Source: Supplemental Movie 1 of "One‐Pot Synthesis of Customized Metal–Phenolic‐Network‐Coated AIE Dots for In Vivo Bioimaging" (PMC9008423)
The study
The authors make nanoparticles with a core of 2TPEA-AQ, a red-emitting dye that fluoresces when aggregated, and a shell of tannic acid complexed with metal ions. They test them as imaging agents in cells, tumour-bearing mice and zebrafish larvae.

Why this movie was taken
It is the zebrafish imaging test. A living wild-type larva (strain AB, 2 days postfertilization) had the copper version of the particles (2TPEA-AQ@AIE-TCu dots) injected into its heart and was then filmed under a fluorescence microscope, excitation 485 nm. Red is the particles' fluorescence; the paper does not say what the green or the orange spot is. Single panel. The authors' regions of interest were the dorsal aorta, cardinal vein and posterior cardinal vein; none is labelled in the frames shown. No clock or scale bar is visible in those frames, and frame interval and playback speed are not given.

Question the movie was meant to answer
Where is the red fluorescence in the larva after injection, and does its distribution or brightness change over time?

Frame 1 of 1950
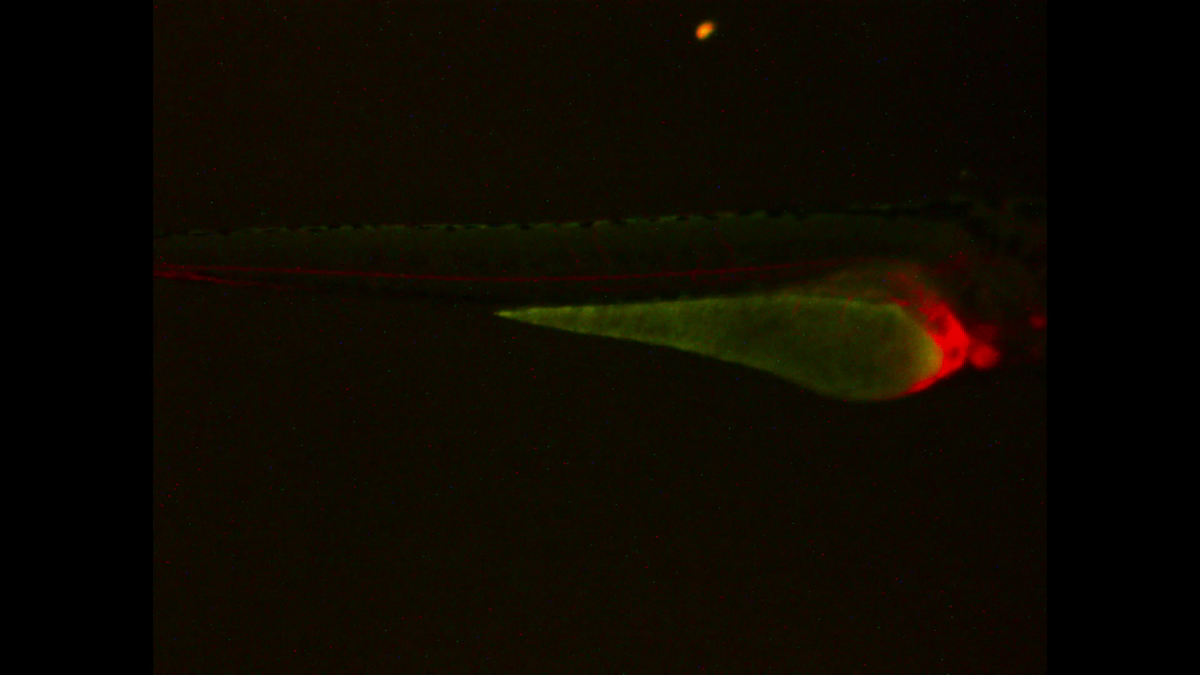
This is the closed circulation of a living 2-day zebrafish larva, seen from the side with the front of the head cut off. At this age the two-chambered heart, atrium then ventricle, sits just in front of the yolk. It drives blood through the arch arteries into the dorsal aorta beneath the notochord. Blood returns from the tail through the caudal and posterior cardinal veins, then crosses the anterior yolk in the broad common cardinal veins to the heart. The AIE-TCu dots were injected into the heart, so they test whether blood carries them through this loop, and whether they stay in it, leak out or are taken up by cells.

Circulation has already carried some dots down the trunk. They fill a thin axial vessel, probably the aorta, with faint intersegmental branches above. Toward the tail a second strand lies below it, probably the vein, but it fades out before reaching the tip of the yolk extension, so dot-bearing venous blood may not have returned that far. Most signal lies at the front of the yolk and in a bright rounded lobe with a fainter one above it, probably the venous inflow and heart chambers. Dots leaked during injection could also contribute. A small separate spot sits farther headward. The yolk's own glow is probably autofluorescence. One frame cannot show heartbeat or flow.

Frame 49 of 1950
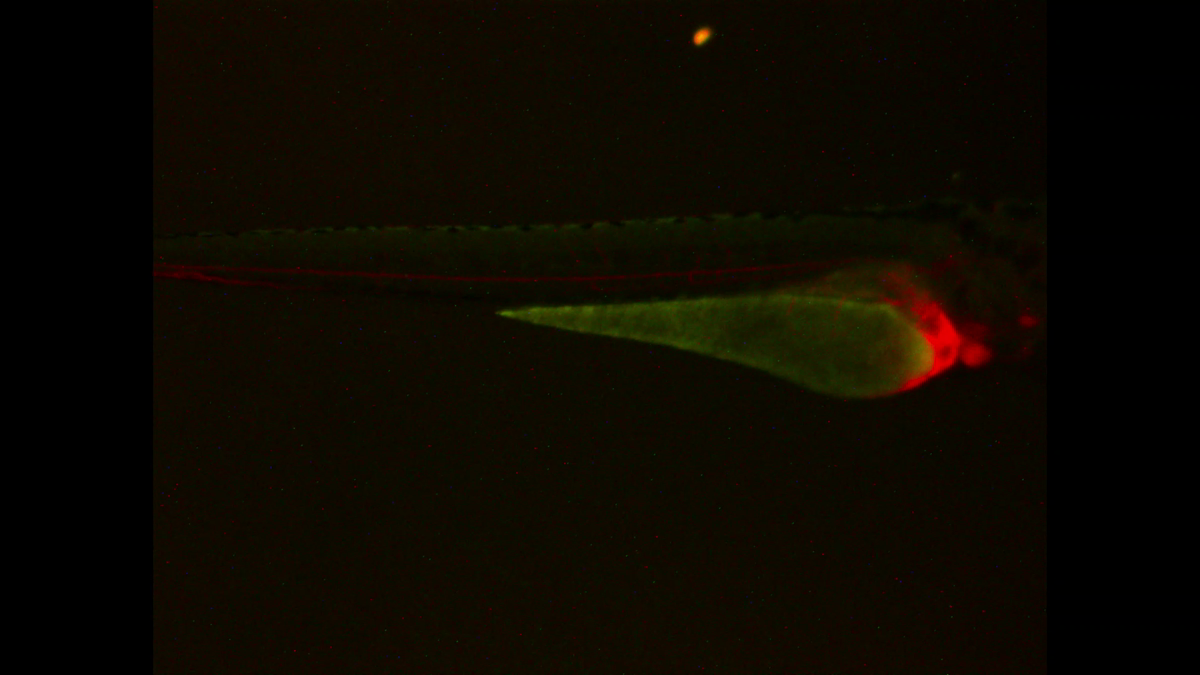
The dots have hardly redistributed over this interval. The brightest pool still sits at the front of the yolk, and the trunk vessels remain narrow lines without a spreading haze, so no leakage into muscle is visible. Stable brightness does not mean stopped blood, because steady flow keeps a vessel equally filled.

Dark round gaps within the anterior pool keep their places, so they are not drifting blood cells. They are probably melanophores, which spread over the yolk at this age and would block light from below. The lobe ahead of the yolk varies slightly between frames, consistent with a beating chamber, but sampling is too sparse to show a rhythm.

Along the mid-trunk, a second strand is now slightly clearer beside the main vessel, with short links between them. This could be artery and vein filling, but the larva has also shifted slightly, which could bring vessels into focus. The same shift probably explains the slightly shorter yolk outline, rather than yolk consumption.

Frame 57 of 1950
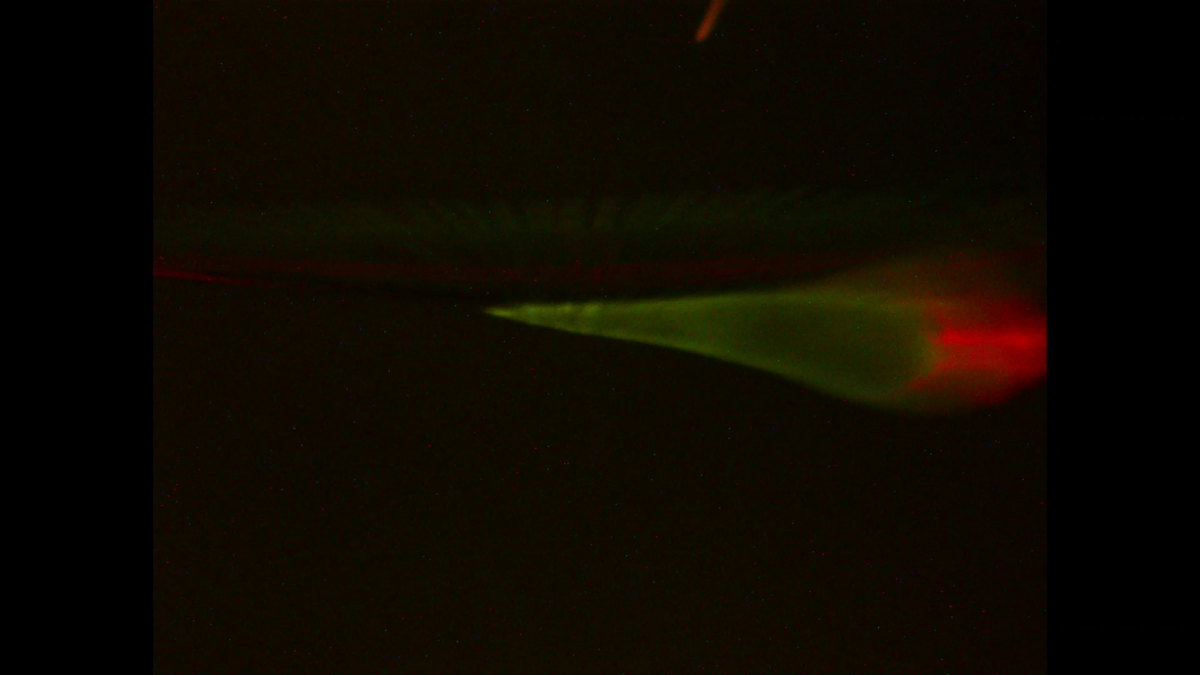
The circulation has probably not redistributed the dots here. The signal seems to surge forward from the yolk front, but this is most likely smear from a magnification change during exposure. The whole scene streaks outward from a point near the mid-trunk: the yolk extension's tip moves tailward, the anterior yolk stretches headward, and the trunk muscle fans out above. The bright spot outside the larva is drawn out too, which a heartbeat, a burst of flow or a muscle twitch could not do.

The hazy band where the trunk vessels had been sharp is therefore not evidence of dots leaking through the endothelium into muscle. The tailward vessel, running almost along the streak direction, still appears as a narrow line. The dimmer anterior pool need not mean clearance, since its light is now spread over a larger area. The heart lobe and the dark gaps, probably melanophores, cannot be resolved, so this frame says nothing about beating or flow.

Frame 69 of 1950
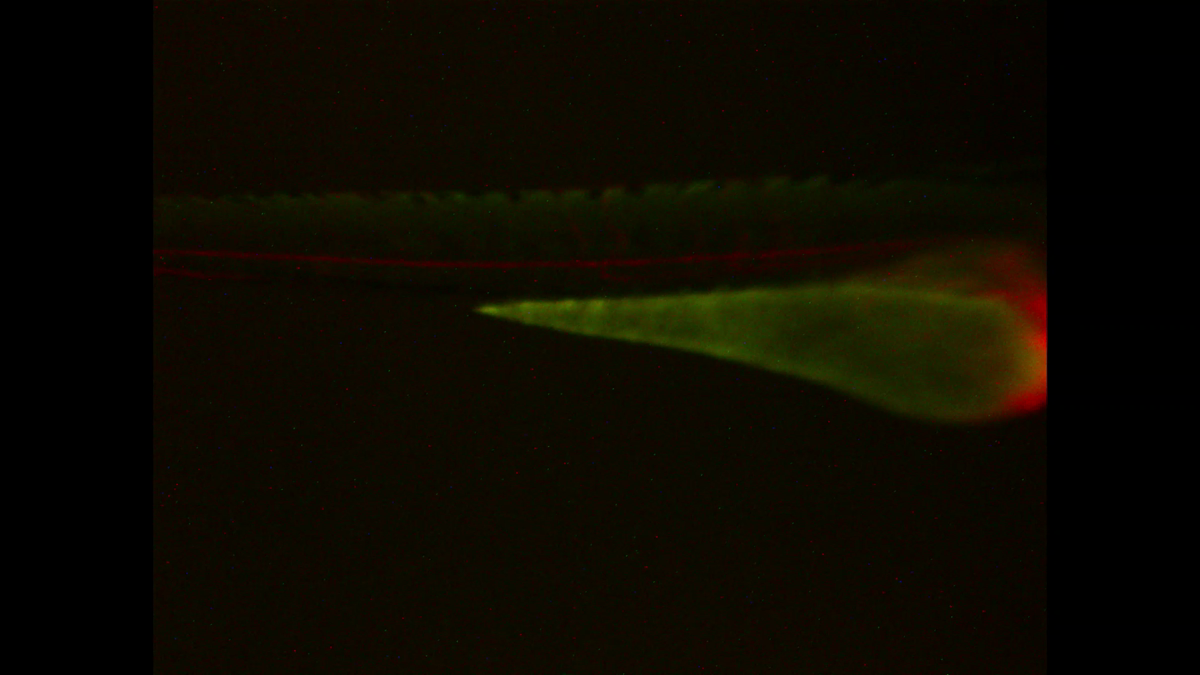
The dots are still confined to blood vessels. With the view sharp again at higher magnification, the main axial vessel is a narrow line along the whole trunk, with no halo in the muscle. This supports the earlier reading that the hazy band was smear, not leakage through the endothelium.

A fainter strand runs just below it above the yolk, and two strands are also visible toward the tail. The upper is probably the dorsal aorta and the lower the posterior cardinal vein, continuing as the caudal vein. Faint, roughly regularly spaced lines rise from the axis between the muscle segments, as intersegmental vessels do, so some dots have probably entered these smaller branches.

The anterior pool looks smaller because the heart region now lies out of view, so this is not clearance. What remains curves around the front of the yolk, the course expected of the common cardinal vein, though leaked dots there cannot be excluded. Flow direction and heartbeat remain unresolved.

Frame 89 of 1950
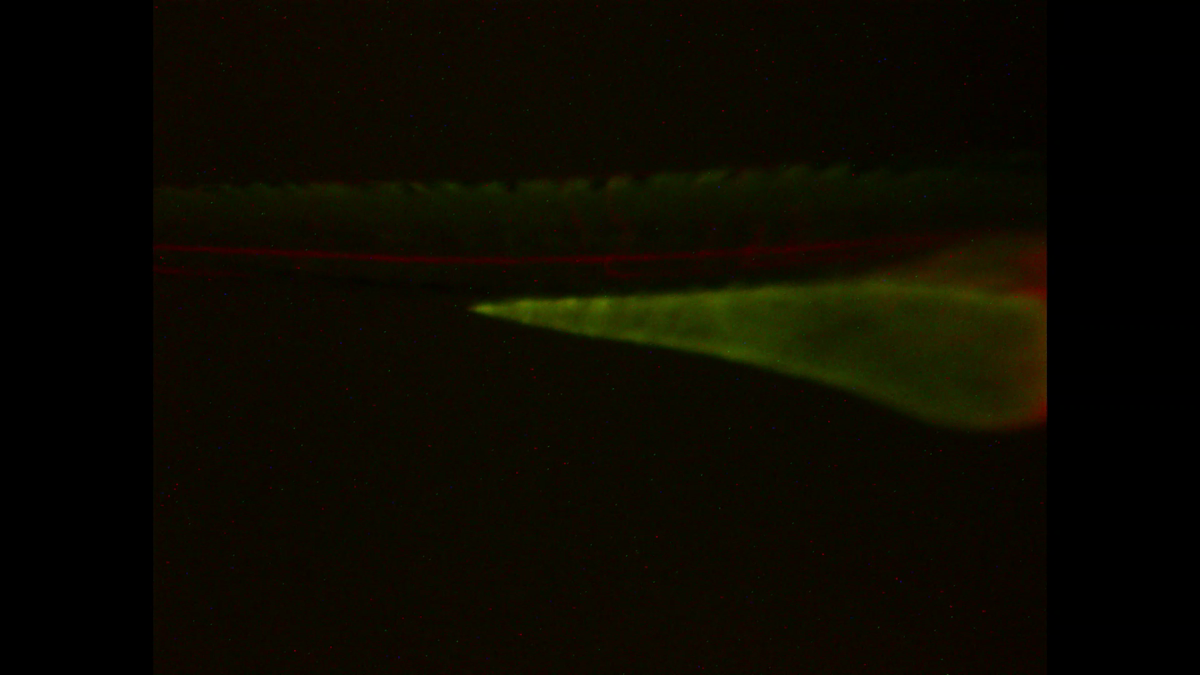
The dots stay within the blood vessels, with no visible net redistribution. Almost all of the bright signal at the yolk front has gone, but the yolk also looks larger and its front has passed out of view, so this is a further change in magnification and framing, not clearance by the circulation.

The probable dorsal aorta remains a continuous line along the trunk, and the fainter strand beneath it persists. Short lines still rise from the axis into the muscle, supporting dot entry into intersegmental vessels. Slight softening near the yolk affects tissue edges too, so it is probably focus rather than leakage.

In other zebrafish studies, scavenger endothelial cells of the caudal vein take up many nanoparticles within about an hour of injection (PMC9665412). Here the probable vein is still dimmer than the artery and shows no bright clusters, so strong venous uptake is not evident in the visible stretch. The more distal tail is out of view, and early or weak uptake could be missed.

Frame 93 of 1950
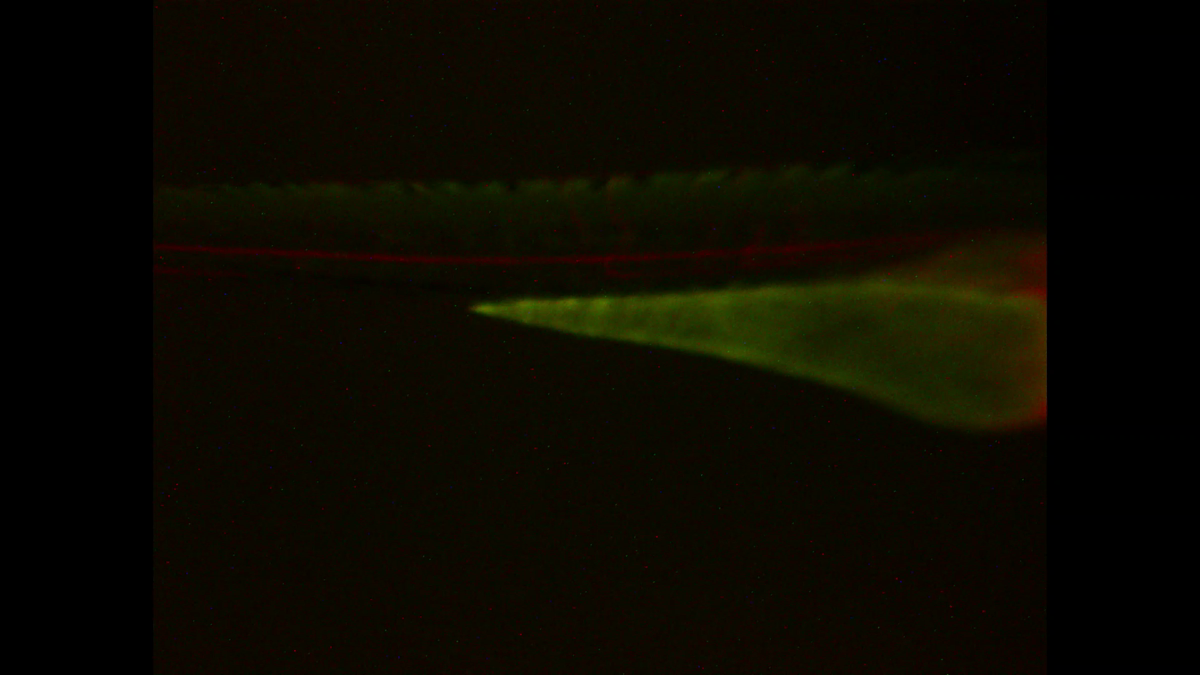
The dots' distribution does not visibly change across these four frames. The probable dorsal aorta keeps the same width and brightness, with no new haze in the muscle, so neither leakage nor clearance is evident. The interval is too short to exclude slow uptake.

The vessel layout gives a clue to the return route. Above the rear of the yolk extension, a short dot-filled branch drops from the level of the aorta and hooks headward into the lower strand, almost in line with a faint vessel rising between the muscle segments. This is probably a venous intersegmental vessel passing beside the aorta to drain into the posterior cardinal vein, where blood normally runs headward. A direct artery-to-vein link is possible, since a flat view cannot separate crossing from joining.

The earlier notes made the lower strand sound continuous, but it is clear only headward of this hook and again near the tail. The stretch between may hold fewer dots or lie out of focus.

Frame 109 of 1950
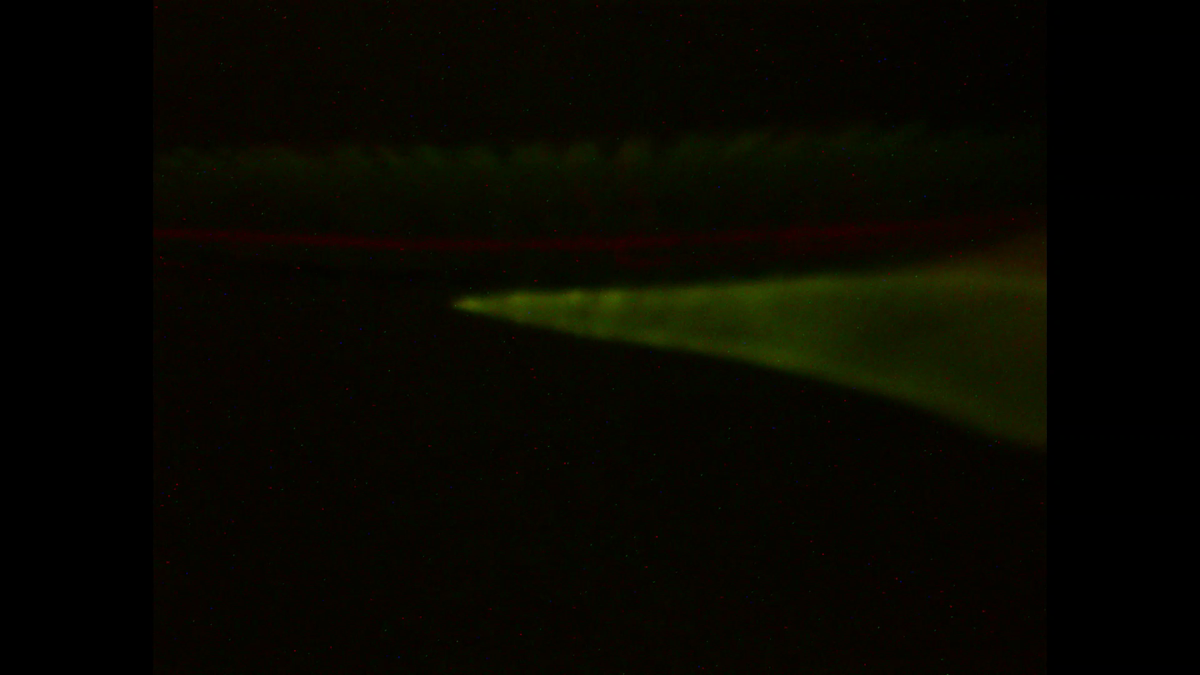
The dots probably remain in the same vessels; nothing here shows clearance or leakage. The probable aorta dims and looks broader, but the yolk's glow and the trunk muscle dim and soften with it. Blood clearing the dots should not fade yolk autofluorescence too, so higher magnification and poorer focus explain the change better. A small real loss of dots could be hidden beneath it.

The hooked branch keeps its place relative to the yolk extension, and farther headward the two strands blur into one band. The band stays along the vessel axis, with no haze spreading through the muscle segments, so it probably still represents the aorta with the posterior cardinal vein just below it. The lower strand near the tail is no longer distinct and the last signal at the yolk front is gone, but both regions have moved toward or past the edge of view, so neither need have emptied. Flow and uptake remain unresolved.

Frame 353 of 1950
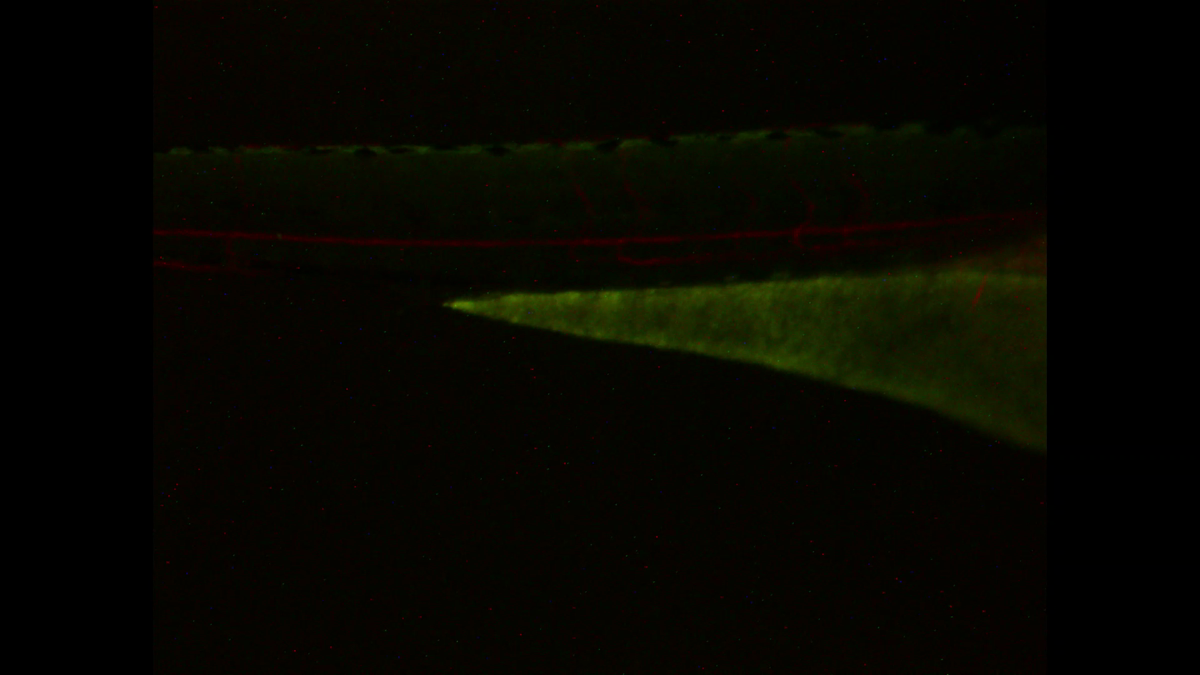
Dot-bearing blood is probably creeping headward along the vein near the tail. As focus returns, the lower tail strand reappears, but its leading edge also shifts headward step by step past the tailmost intersegmental vessel. Its signal above background rises about fourfold across the steady view, against only about a quarter for the aorta beside it, so refocusing alone does not explain it. This offers a simple reason for the gap headward of it: dot-bearing venous blood has not reached there yet.

Late in the interval a short dot-poor stretch appears in the aorta near the first hook and starts to move tailward, the first direct hint of arterial flow. It may be a cluster of blood cells or a parcel of plasma with few dots.

Dark melanophores on the back, yolk texture and vessels sharpen together, and several intersegmental vessels now reach well up the muscle. Faint signal along the back probably marks the dorsal longitudinal vessel linking their tips. Repeated hooks beneath intersegmental vessels favour venous drainage into the posterior cardinal vein; in zebrafish trunks about half of these vessels become veins (PMC6737902). The aorta has no halo, so no leakage is evident. A short streak over the yolk keeps its place, so it is not a passing particle.

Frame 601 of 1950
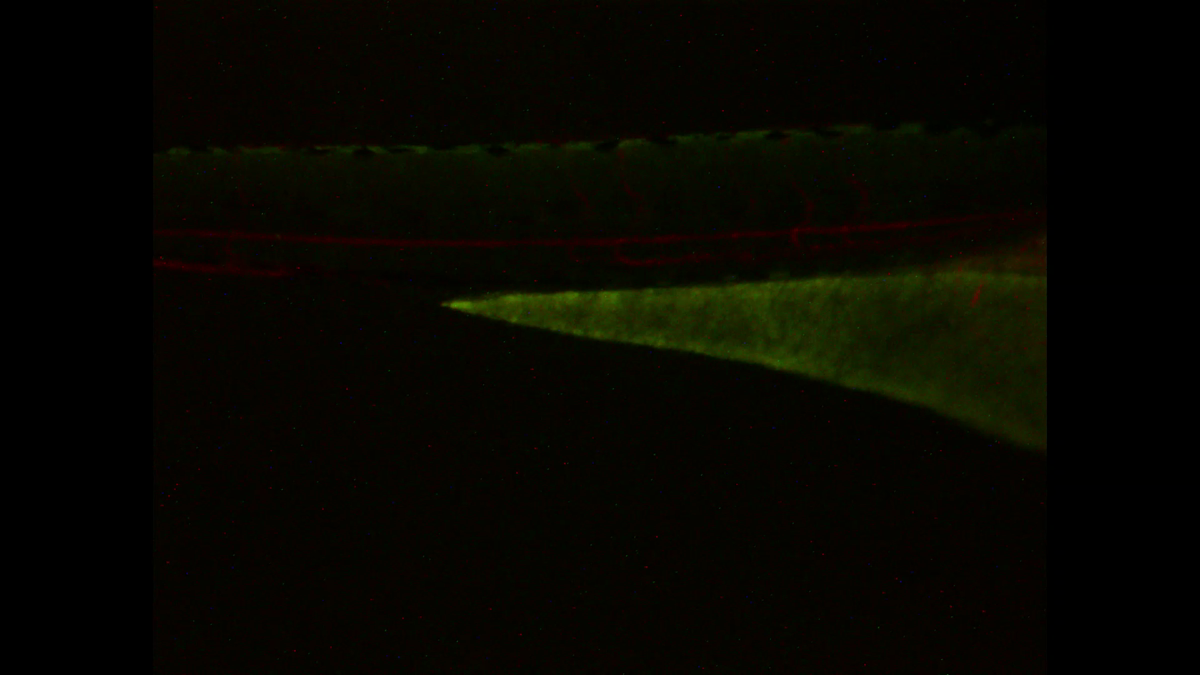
Blood flow becomes directly visible, and it is slow. A dot-poor stretch drifts smoothly down the aorta, from above the rear of the yolk extension, past the extension's tip, to the tailward edge of view over about 250 frames. Arterial blood is therefore moving tailward, as expected, and a single mark can be followed through many images. Normal 2-day embryos reach about 2.5 mm/s in the aorta at peak (PMC1955438), enough to cross this view in about a second, so flow here looks sluggish unless playback is slowed. The anaesthetic or injury from the heart injection could be responsible.

The vein near the tail brightens as dot-bearing blood returns. Its bright end reaches a point short of the yolk extension and seems to stop, but halfway through the interval a fainter segment appears headward of it. The apparent stop was therefore not the limit of the blood; ventral melanophores may hide a short stretch there.

Meanwhile the aorta loses about a fifth of its signal, so dot-rich blood may be giving way to poorer blood. Slow filling of the vein explains its gain without uptake, although dots sticking to scavenger endothelium could add to it. No leakage into muscle is visible.

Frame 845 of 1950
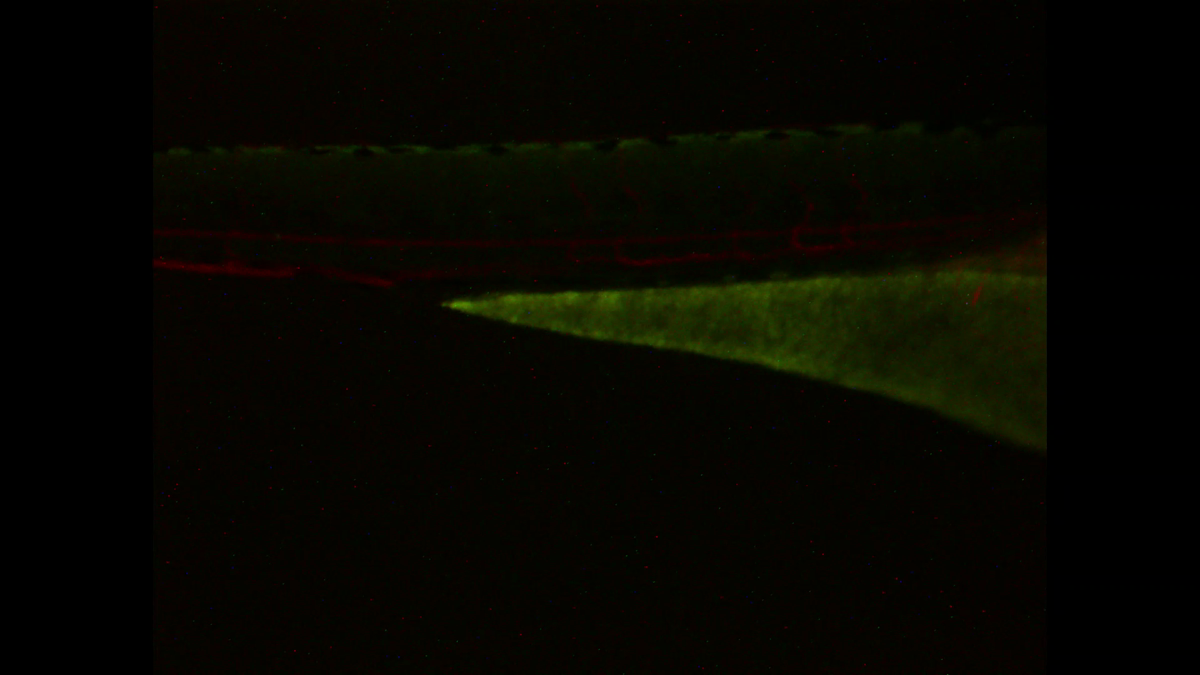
Dot-bearing blood advances headward through the posterior cardinal vein. The segment near the yolk extension's tip brightens, then a diffuse leading edge passes the tip and travels along the vein above the extension, while the stretch ahead stays dark. Faint marks within the tail vein creep headward, opposite to those in the aorta. A moving edge is what slow venous return would produce; capture at a fixed wall would not by itself require one, although wall uptake behind it could add signal.

The aorta dims by about a quarter late in the interval, beginning at its headward end and then farther tailward. That order suggests blood carrying fewer dots is arriving from the heart, rather than dye fading everywhere at once. A slight focal shift could contribute, although the dorsal melanophores stay similarly sharp.

The second hook now joins its neighbour through a bright lower limb, as venous intersegmental vessels do when they drain into this vein. The signal there hugs the vein's upper edge, probably because each small vessel feeds a narrow stream that slow blood mixes poorly. No haze spreads into muscle, so leakage does not explain the aortic dimming.

